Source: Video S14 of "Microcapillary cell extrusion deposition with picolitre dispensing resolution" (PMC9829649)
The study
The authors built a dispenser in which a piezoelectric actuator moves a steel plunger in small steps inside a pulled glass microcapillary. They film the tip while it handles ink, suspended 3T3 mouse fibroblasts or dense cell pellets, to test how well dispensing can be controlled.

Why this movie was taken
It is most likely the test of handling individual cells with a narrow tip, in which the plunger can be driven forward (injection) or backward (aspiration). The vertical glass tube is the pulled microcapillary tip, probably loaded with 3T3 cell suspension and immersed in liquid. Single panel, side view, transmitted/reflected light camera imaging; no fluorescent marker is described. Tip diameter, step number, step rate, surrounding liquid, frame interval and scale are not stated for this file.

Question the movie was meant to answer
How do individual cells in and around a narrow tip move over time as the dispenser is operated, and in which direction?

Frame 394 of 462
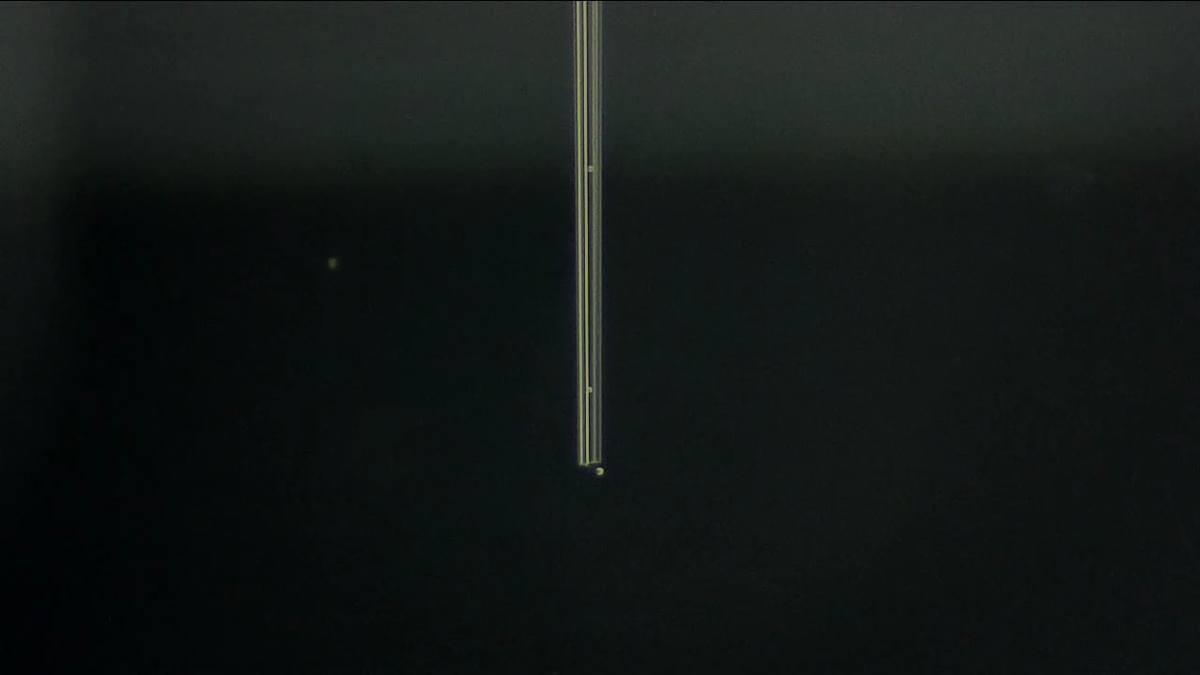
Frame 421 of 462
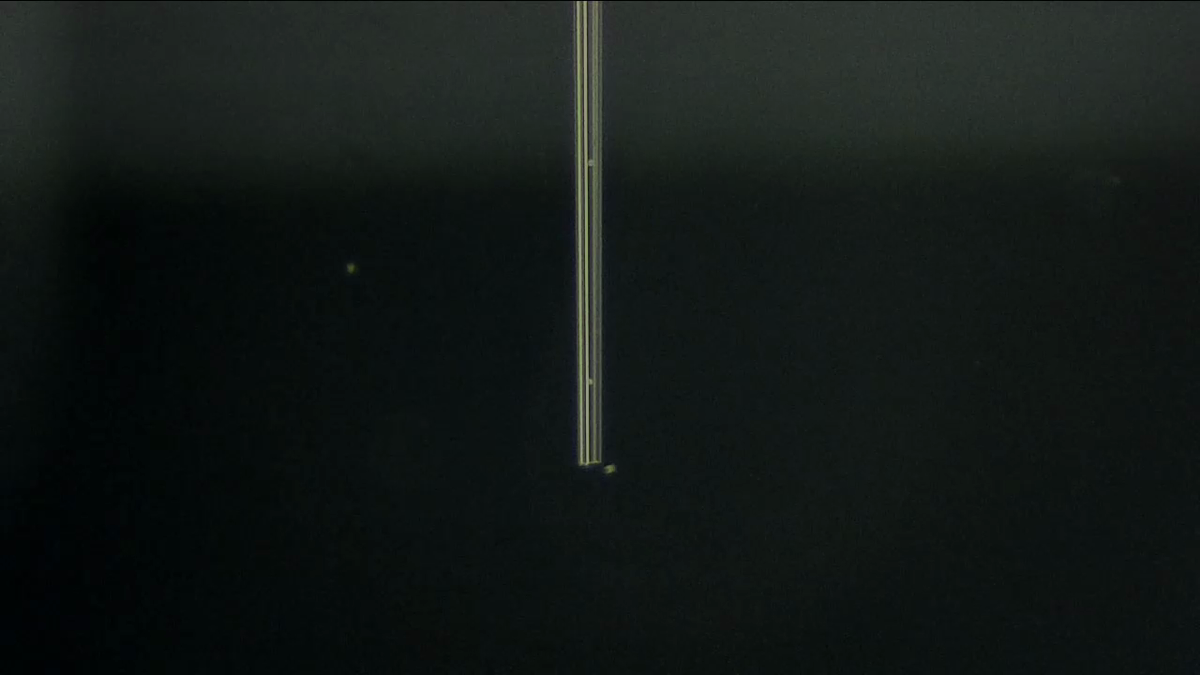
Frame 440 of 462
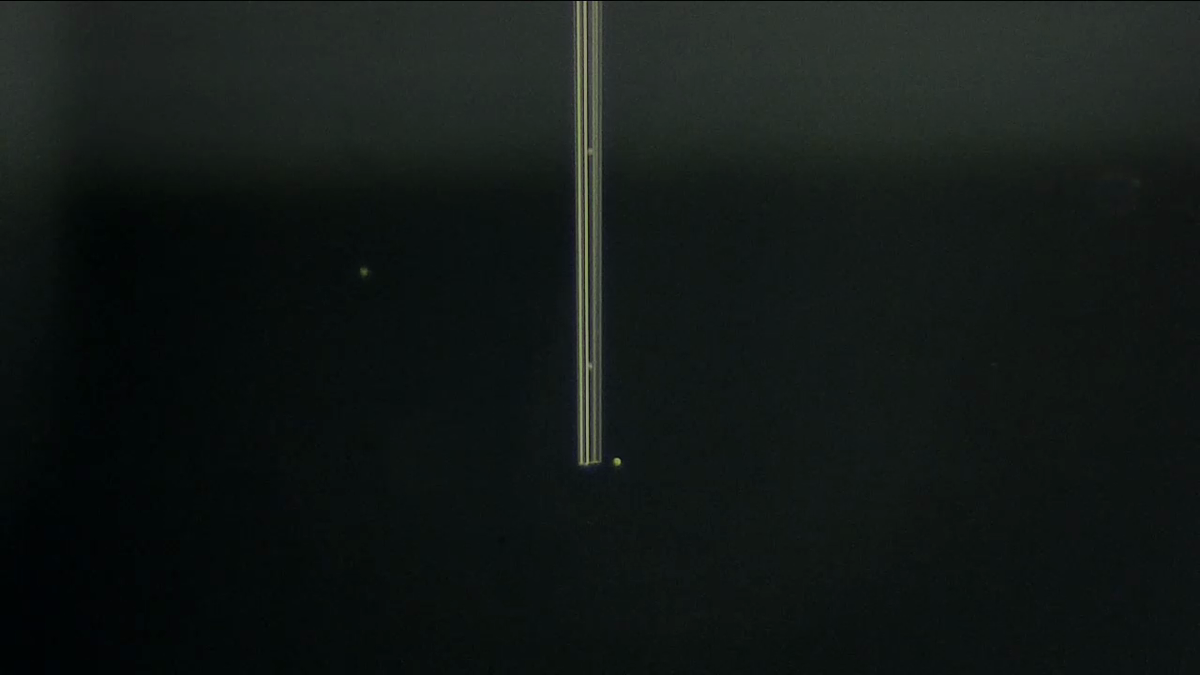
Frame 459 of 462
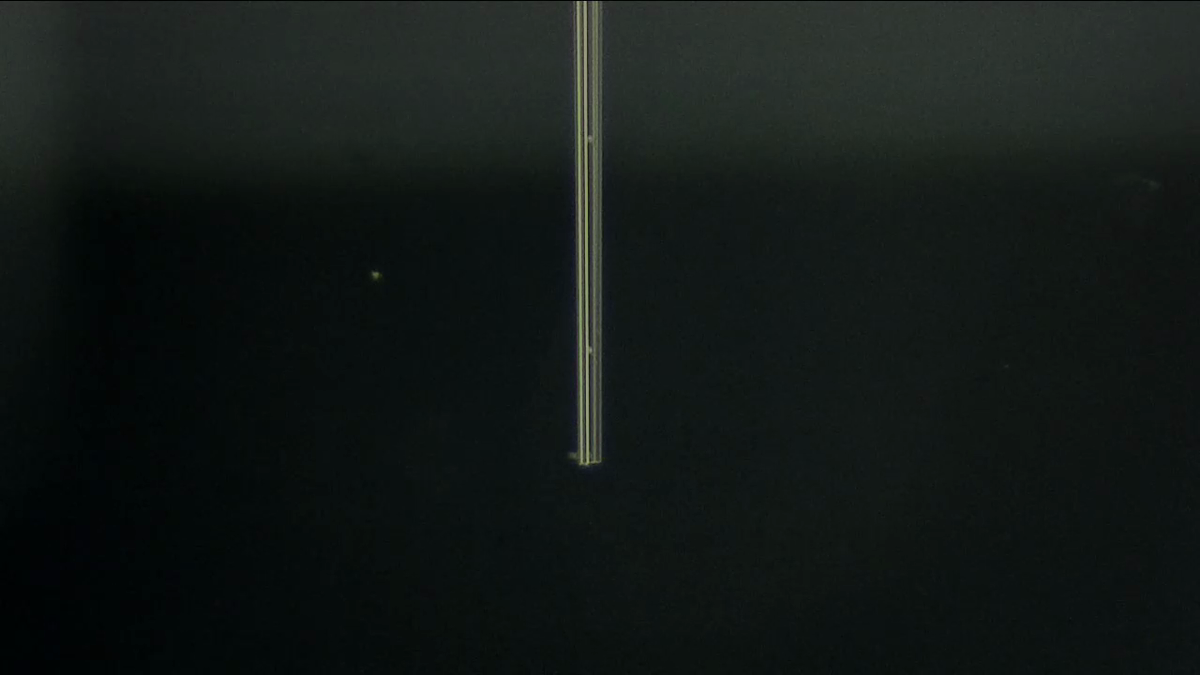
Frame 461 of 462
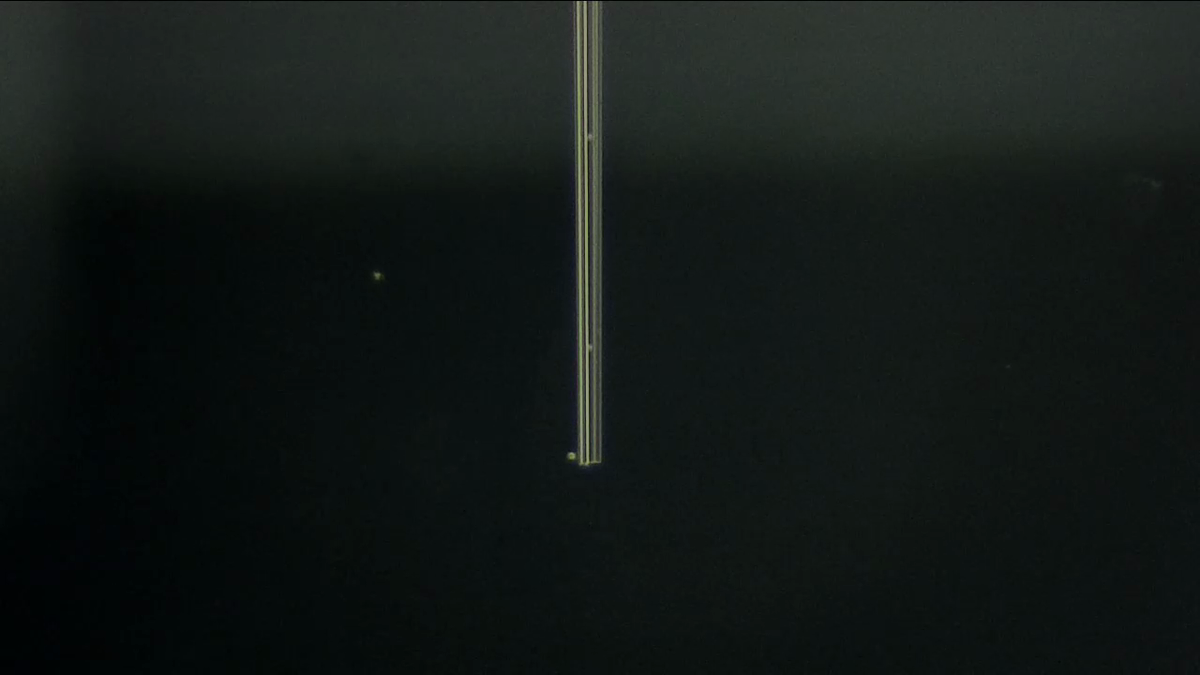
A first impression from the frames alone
The expelled cell leaps upstream across the tip while rising, as if carried around the shaft. Seen: after stalling downstream, the cell rises slightly by frame 447, moves back across the capillary above the rim, and lies close to the opposite wall by 459-461. The upstream outside body keeps drifting the usual way. Established: a passive cell cannot outrun or oppose the bath current without a local push, and suction at the mouth would pull a cell above the rim down toward the opening. Inference: the path could be part of an orbit around the shaft, passing in front of or behind it. Steady streaming around a tip vibrating along an ellipse could drive such an orbit. A sticky strand swinging the cell around is the main rival.

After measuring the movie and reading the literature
Shaking dispenser tip may sweep cells around
In two movies, one expelled cell in each, the cell moved faster sideways when the image of the glass tip blurred, and in the first it darted right across the tip, which suggests but does not prove that tip shaking stirs the liquid and carries the cell.

Untested first: no tracer beads, no shaking without pumping, no second view and no step timing exist, so the cause below is inferred, from one cell in each of two movies.

A fibroblast pushed out of a fine glass tip should drift with the bath, sink, or be sucked back in. Here it waits to the right of the tip, rises slightly, smears into a streak, passes across the capillary just above the rim and reappears on the left: about 45 px in 15 frames. The first reader's observation is correct.

The useful addition is timing. The cell darts twice, in frames 417-425 and 447-460, and both times (2 of 2) the capillary edges lose sharpness. In between it creeps at under 0.3 px/frame. Up to frame 453, speed and sharpness are strongly anticorrelated (rho -0.76), while a body upstream keeps its ordinary drift. Lumen cells then move at no more than about 1 px/frame, so suction alone cannot account for a sideways leap above the rim (inference). But the fitted shaking is tiny here, about 0.2 px.

MOESM16 shows gross, mainly horizontal blur, fitted at 0.9-2.3 px. Its cell crosses the tip's midline seven times: four clearly with a blurred tip, two at the edges of blur, and one with a sharp tip. Before frame 470 it typically sinks while the tip is sharp, and moves more sideways and slightly up while blurred. Against the reading, total speed over the whole track is only weakly tied to blur (rho -0.19), and in frames 500-560 the cell drifts smoothly beside a moderately blurred tip. Its distance from the mouth ranges from 6 to 49 px, which argues against a fixed tether but not a slack strand.

The simplest reading is that stepping shakes the tip and the shaking stirs a local flow. An orbit round the shaft is possible: the crossing cell appears as faint patches between the glass lines, favouring passage behind. Its direction and closure are not shown, and pumping at the same time may contribute.

The paper reports part of this. Its supplement says an ejected cell could be captured around the nozzle; Fig. 6d shows cells lifted in a 'vortex pattern' at a 32 um tip, linked to tip size and turbulent flow. I found no mention of tip shaking. Fig. S3, which shows this experiment, could not be displayed.

The physics is known: an oscillating micropipette traps beads, and beads round a vibrating pillar circulate and rise near its apex. Only the unintended setting in a cell dispenser may be new. Shaking without pumping, with beads and two views, would decide.

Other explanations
1. Pump flow at the mouth alone, about 12%. For: stepping would pump and shake together. Against (main movie): the cell outside averages 3 px/frame while lumen cells move at most about 1 px/frame in that interval, upward; suction weakens outside the mouth and cannot carry a cell sideways past the opening to above the rim (inference). Lumen cells did reach about 2.9 px/frame down during earlier injections, but not then. In MOESM16 lumen flow was not measured while the cell was outside, so jet or aspiration may drive part of that motion, including the return to the mouth at 540-596.
2. Sticky strand or adhesion swinging the cell, about 12%. For: the cell lingers near the rim. Against: no strand seen at 2.5x gain; in MOESM16 distance from the mouth varies from 6 to 49 px, so there is no single fixed radius. A thin, slack strand is not excluded, and DNase was not tried.
3. Bath current or gust, about 4%. Against: the upstream body keeps drifting right while the cell goes left.
4. Camera shake, blending or splicing, about 2%. Against: in the main movie tip position stays within about 0.3 px and the cell is seen on both sides.
5. Slow whole-tip displacement: not seen in the main movie; not measured in MOESM16.

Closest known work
Nearest: PMC6068837 (opened), 'Hydrodynamic Tweezers': a piezo-driven micropipette oscillating in a circle at 350 Hz makes a vortex that traps 97 um beads up to 200 um away; it was inspired by released objects being trapped again while the piezo vibrated. Same: piezo-shaken pipette holding an object nearby, and the side effect itself. Differs: deliberate drive, no pumping through the tip.
PMC6316184 (opened): circularly vibrating micro-pillar (4 um, 1 kHz); beads circulate and are suddenly raised near the apex. Differs: pillar on a plate, no dispensing.
PMC12471655 and PMC6265899 (abstracts only): streaming from vibrating microstructures rotates cells or microbeads.
What is left as new: only the setting, a possible unintended version in a piezo plunger cell dispenser. Not found in 6 title-and-abstract searches, which is a limited search.

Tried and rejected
Whole-tip drift in the main movie: within about 0.3 px. Gross blur in the main movie: not found, 0.2-0.25 px only. Total speed against blur over all of MOESM16: weak (rho -0.19; |dx| rho -0.42, no shift as low); the stronger numbers use a cut at frame 470 chosen after seeing the track. A consistent orbit direction: not established, as MOESM16 was decoded only every 7th frame. Search for the Fig. 6d movie: MOESM12, 13 and 4 were other experiments. Correction to my first version: 6 literature searches were made.

